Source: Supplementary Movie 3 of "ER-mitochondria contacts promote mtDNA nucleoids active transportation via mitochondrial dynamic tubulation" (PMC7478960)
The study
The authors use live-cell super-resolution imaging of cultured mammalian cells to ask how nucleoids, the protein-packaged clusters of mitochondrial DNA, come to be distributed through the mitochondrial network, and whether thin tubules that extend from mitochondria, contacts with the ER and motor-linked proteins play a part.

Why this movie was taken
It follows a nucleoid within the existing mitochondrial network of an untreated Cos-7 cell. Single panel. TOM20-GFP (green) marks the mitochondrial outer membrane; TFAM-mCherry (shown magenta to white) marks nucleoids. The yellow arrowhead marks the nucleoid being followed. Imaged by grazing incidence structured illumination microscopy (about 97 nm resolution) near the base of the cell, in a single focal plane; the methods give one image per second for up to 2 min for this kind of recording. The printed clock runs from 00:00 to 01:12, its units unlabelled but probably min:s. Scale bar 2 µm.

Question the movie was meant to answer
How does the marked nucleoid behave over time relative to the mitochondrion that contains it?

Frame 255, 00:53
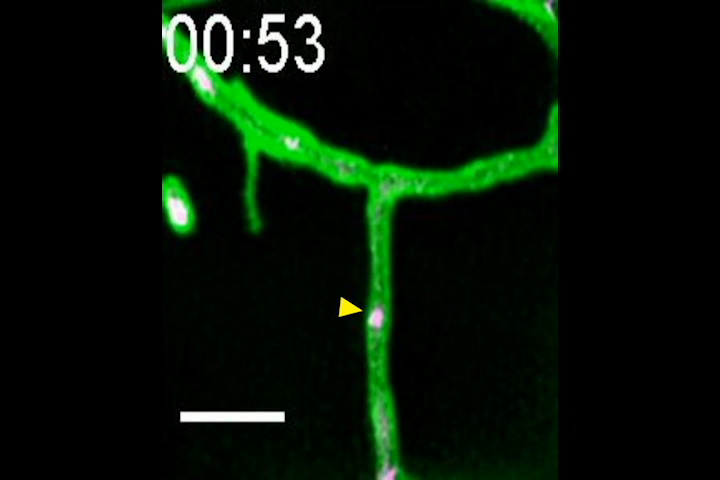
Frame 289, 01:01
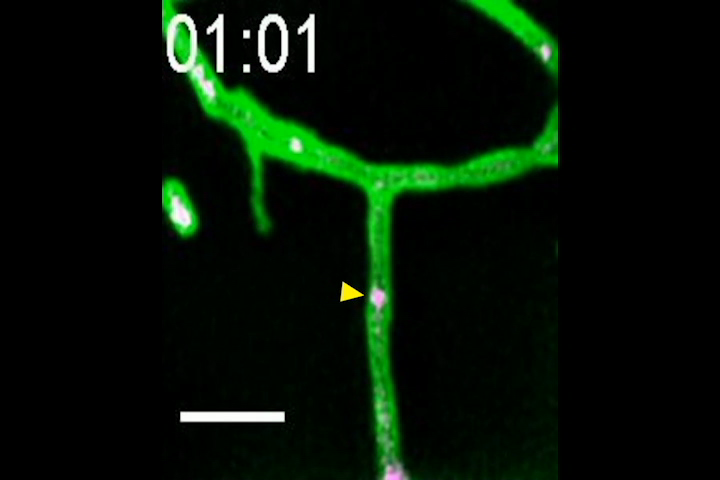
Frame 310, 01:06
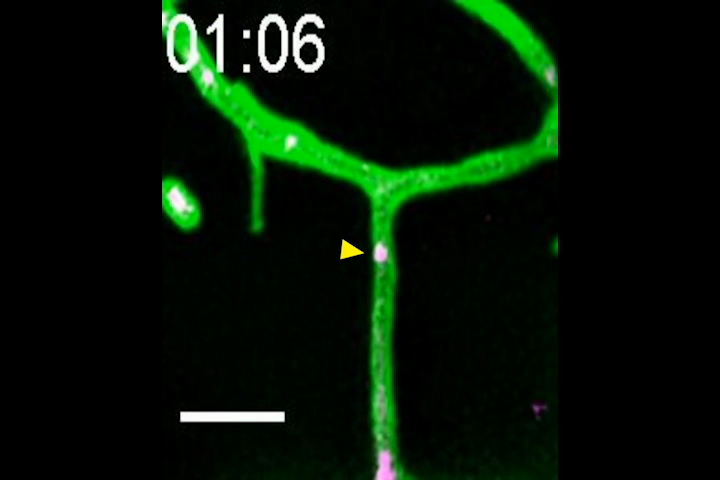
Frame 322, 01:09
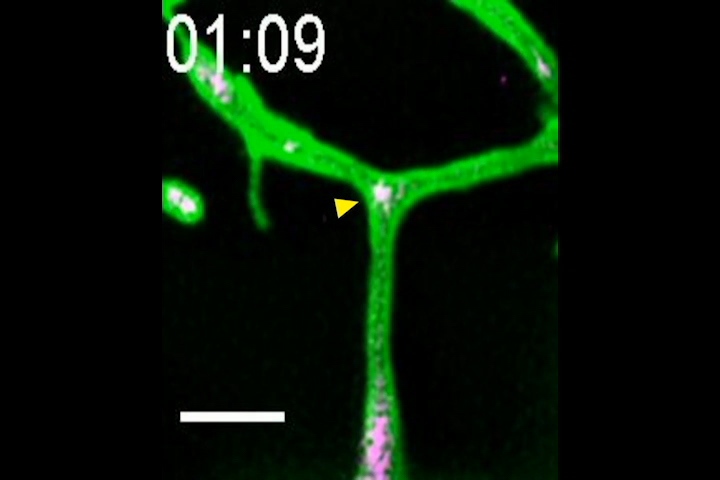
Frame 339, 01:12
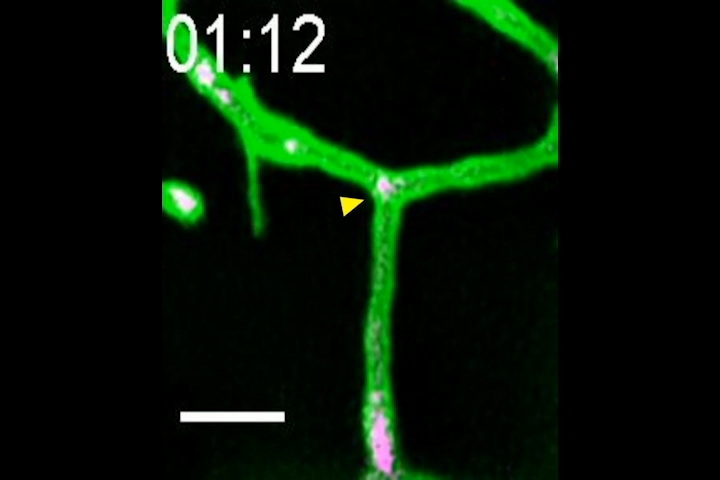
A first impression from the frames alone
The nucleoid jumps into the junction as both ends of its branch flare, so changing tubule geometry may expel or sweep it along. Seen: between 01:06 and 01:08 the junction changes from a narrow neck to a webbed, triangular shape, and the far end becomes a funnel about twice the width of the tubule. In the same interval the marked TFAM focus covers about 1 µm and ends inside the widened junction. By 01:12 both flares have partly relaxed, but the nucleoid stays. Known: in membrane tubes, tension and geometry are coupled. Inference: a tension or pressure pulse could squeeze a confined nucleoid from the narrow tube into the nearest wide space, or drive matrix flow, without a motor acting on the nucleoid. This differs from the slower runs, which happened without such flaring. If general, junctions could act as geometric traps that collect nucleoids. A motor pull coinciding with the shape change remains possible.

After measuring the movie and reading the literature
DNA cluster jumps as its mitochondrial tube flares
In one movie, a cluster of mitochondrial DNA already creeping towards a branch point covered about 0.8 µm within one second, just after the tube holding it had begun to widen at both ends, but a test for fluid sweeping it along found no sign of flow, so the cause remains unknown.

This rests on one event: one nucleoid, one branch, one cell, 72 steps. The test the proposed mechanism most needs came out against it. If matrix flow swept the nucleoid, diffuse TFAM in the tube behind it should shift too. At 67-68 s that texture does not shift, while the nucleoid moves 45 px; the same measure recovers 66 of 66 earlier nucleoid steps, although none was so large and some texture may be fixed to the membrane. The squeeze version fails as well: the tube dips by 19 nm, below resolution, then widens.

What is seen is real. In this untreated Cos-7 cell the nucleoid makes a run, a long pause and a second slow approach to a Y-junction in a tube of nearly constant width. Then, in one image, it covers 0.76 µm, the only step of 72 above 0.36 µm. One frame earlier both ends of the branch have opened: the far end from 438 to 734 nm, the neck from 27 to 38 px, with the nucleoid still in the tube. The picture stays sharp and other objects show no common shift.

What is untested is the cause. Wide tube and a TFAM-rich mass advance from the far end at 67-70 s. But that mass first retreats slightly, its steps do not match the nucleoid's, the mid-tube hardly widens, and the junction opens before the front could arrive. A smaller neck opening at 43-44 s brought no jump. The nucleoid was already approaching at 0.145 µm/s, and earlier speed was unrelated to junction shape. I favour, weakly (0.4), a mechanical disturbance of the branch that helped the last step; a motor or tether pull is as likely. Trapping by the junction cannot be judged from five images.

The paper reads the track as directed transport in a 'static' network. Its figure skips from 64 to 72 s and misses the peak of the flare. Without the last 6 s my 10 s MSD falls from 0.48 to 0.27 µm², but the exponent stays near 1.4 (paper 1.54), so its claim does not depend on the jump. The nearest work I opened, a review, reports pearling moving nucleoids into wide zones, and the source reports width gating. What is left as new is the timing in one event. Four other movies, sampled only, offer no matching test.

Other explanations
1. Motor or tether pull on the nucleoid, flare coincidental or due to the same pull. For: directed runs at 0.159 µm/s (6-11 s) and 0.145 µm/s (61-67 s) without a flare; no flow behind the nucleoid; before 66 s step speed and junction-area change are unrelated (rho -0.01). Against: the jump is twice the largest earlier step and coincides with the largest shape change. No motor or microtubule is imaged. About 0.4.
2. Coincidence with no shared cause: largest step and largest widening fall in adjacent frames of 72, unlikely by chance, but n = 1 and the event was picked after viewing. About 0.1.
3. Tilt or height change in the thin illumination layer imitating the flare. Against: sharp tapered outlines and a steady field. No z data. About 0.07.
4. Wrong identity. Against: the tube focus vanishes in the frame where junction signal rises. For: junction TFAM is already slightly raised at 67 s (35 against an earlier maximum near 34). About 0.03.
Junction as a trap: 1 nucleoid, 5 images, cut off by the end of the movie; cannot tell.

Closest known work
Nearest opened: PMC13627768 (pearling review, passages), which reports that Landoni et al. 2026 saw reversible pearling displace nucleoids towards pearl centres, where they can stay. Same: shape change, then nucleoid in a wide zone. Different: periodic beads, not one flare at a Y-junction and branch end. I did not read Landoni et al. itself. PMC7478960 (source, opened): same track as active transport, and width gating of entry into thin tubules. PMC8610998 (passages) and PMC6143240 (passages): no match in the passages returned. Left as new: only the timing, in one event, of a nucleoid's largest step just after a non-periodic two-ended flare; no mechanism.

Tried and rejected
Squeeze: 19 nm dip only. Flow: no axial shift of diffuse TFAM at 67-68 s, with the measure valid on 66 of 66 earlier steps; limits are that the texture may partly be membrane-fixed or reconstruction pattern, and no earlier step was as large as 45 px. Shifts in other intervals were mostly 0-3 px, with one of 12 px at 68-69 s. Second focus at upper left: no unusual step at 66-68 s (ranks 33 and 67 of 72), so the whole field was not disturbed. Speed against junction area before 66 s: rho -0.01. Co-movement of two nucleoids before 66 s: rho 0.14, n = 40, p = 0.40. Nucleoid at locally wide tube: excess 15 nm, SD 43 nm. My earlier wording of a bolus pulse from the far end is withdrawn as the favoured cause: the junction opened at once and steps do not match. Junction area rose only from 1.68 to 1.86 µm² because its disc includes the arms.

